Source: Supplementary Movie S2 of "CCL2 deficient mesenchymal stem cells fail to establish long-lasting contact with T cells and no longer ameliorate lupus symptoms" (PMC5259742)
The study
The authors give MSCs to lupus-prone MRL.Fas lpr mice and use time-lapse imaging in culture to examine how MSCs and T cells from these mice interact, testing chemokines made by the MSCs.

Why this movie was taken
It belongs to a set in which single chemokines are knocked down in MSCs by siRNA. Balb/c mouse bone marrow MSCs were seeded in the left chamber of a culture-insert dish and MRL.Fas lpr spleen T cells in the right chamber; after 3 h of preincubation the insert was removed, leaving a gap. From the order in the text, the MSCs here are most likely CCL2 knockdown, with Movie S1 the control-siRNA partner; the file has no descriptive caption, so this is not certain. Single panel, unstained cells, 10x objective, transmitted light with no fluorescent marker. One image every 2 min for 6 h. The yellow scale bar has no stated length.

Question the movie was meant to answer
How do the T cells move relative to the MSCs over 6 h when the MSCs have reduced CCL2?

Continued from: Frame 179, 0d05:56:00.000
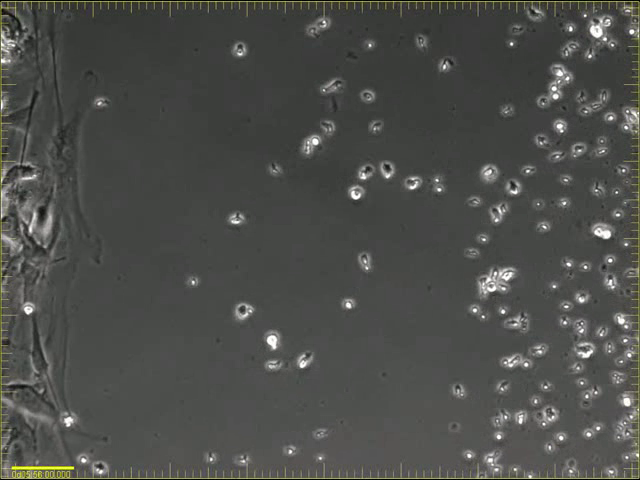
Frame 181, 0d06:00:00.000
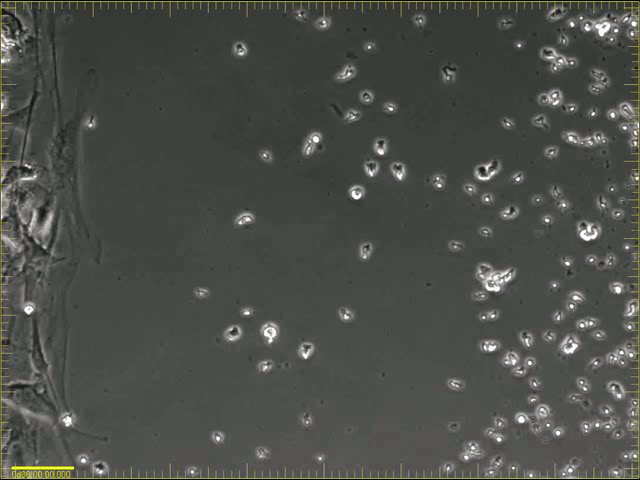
As the assay ends at 6 h, the leading T cell reaches the edge of an upper MSC lamella. It moves the last short distance obliquely, then elongates along the margin in apparent contact. Touch or slight overlap cannot be separated here, and the earlier contact that broke within minutes warns against calling this recruitment.

T-cell headings remain split. Four T cells low in the gap all crawl inward, a local agreement that keeps weak residual attraction possible, though outward spreading from the crowded side could also produce it. Three in the upper gap move away from the MSCs, and so do the larger T cell near the front and the smaller one beside it, both slightly. Between these groups, the T cell that had met a small bright cell separates from it and gains ground inward.

On the seeded side, the rosette rearranges but persists, two large cells join, and a bright cell shifts inward with its partners, consistent with reversible adhesion.

The MSC border is stable. Over 6 h T cells were motile, but few reached it. Weak guidance fits CCL2 loss; only the control can assign the cause.

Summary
MSCs are adherent stromal cells that can release chemokines, including CCL2, into the gap. T cells with matching receptors can bias actin-driven crawling toward the source; a study with human MSCs reports that they use CCL2 to attract mouse T cells (PMC7077055). Here CCL2 is probably knocked down, though nothing in the image reports it.

In the first minutes the MSCs form a nearly straight margin and scattered T cells already occupy the gap. By 48 min the T cells have been crawling with changing headings and forming brief contacts, while rounder cells drift slowly away from the MSCs. Explorers advance by 1 h 34 min and turn back by 1 h 58 min. Inward movement recurs by 2 h 18 min, again mixed with reversals. Two T cells cross deep into the gap by 4 h 22 min. One touches the lamella of an MSC protrusion at about 4 h 30 min and has left it by about 4 h 40 min. Another apparently reaches an MSC lamella at 6 h. Over 6 h the count on the seeded T-cell side roughly doubles and the gap gains about half as many again, but the zone beside the MSCs stays almost empty. MSCs extend and retract protrusions without advancing as a sheet.

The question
The movie answers this partly. Facing MSCs with presumed CCL2 reduction, T cells stay motile but show no sustained collective migration toward them: tracked inward and outward moves in the gap are about equal, with a slight outward excess that includes drifting cells. The 2 h 18 min, 3 h 40 min and 5 h 18 min frames show the sparse zone beside the MSCs. The sequence from 4 h 22 min to 4 h 48 min shows approach, brief contact and departure, and 6 h shows one late apparent arrival. This favours persistent random motility with outward spreading, although weak attraction remains possible.

In the companion Movie S1, probably the control-siRNA partner, T cells flood the gap and crowd the MSC border: counts in an equal band beside the border rise from about 5 to over 150, against about 4 to 5 here. That contrast is what loss of a CCL2 cue would predict. However, S1 starts with more T cells and many more enter, so cell supply may contribute, and another uncaptioned companion (S3) also keeps a sparse MSC side. Knockdown is unconfirmed here, so the cause still needs captions, replicates, matched T-cell density and full tracks.

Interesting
First, T cells repeatedly gather around bright, refractile cells, and some of these shift with their partners. This could be adhesion to dying or activated cells, with pulling. I am fairly confident of the association, less of the pulling. Viability and lineage dyes, integrin blockade and tracking against local drift would test it.

Second, one T cell carries a bright round body that trails through its turns (about 1 h 58 min to 4 h 48 min, if its identity holds through the contacts). It is probably attached at the uropod and may be an apoptotic cell or another leukocyte. I am moderately confident. Uropod staining with annexin V and lineage markers would identify both.

Third, T cells reverse close to the MSCs, including one that leaves within minutes of touch. This could mean random repolarisation, receptor desensitisation or a local repellent. I am confident of the reversals but not the cause. Turning angle against distance, compared between control MSCs, knockdown MSCs and an empty border, plus receptor blockade, could separate these.

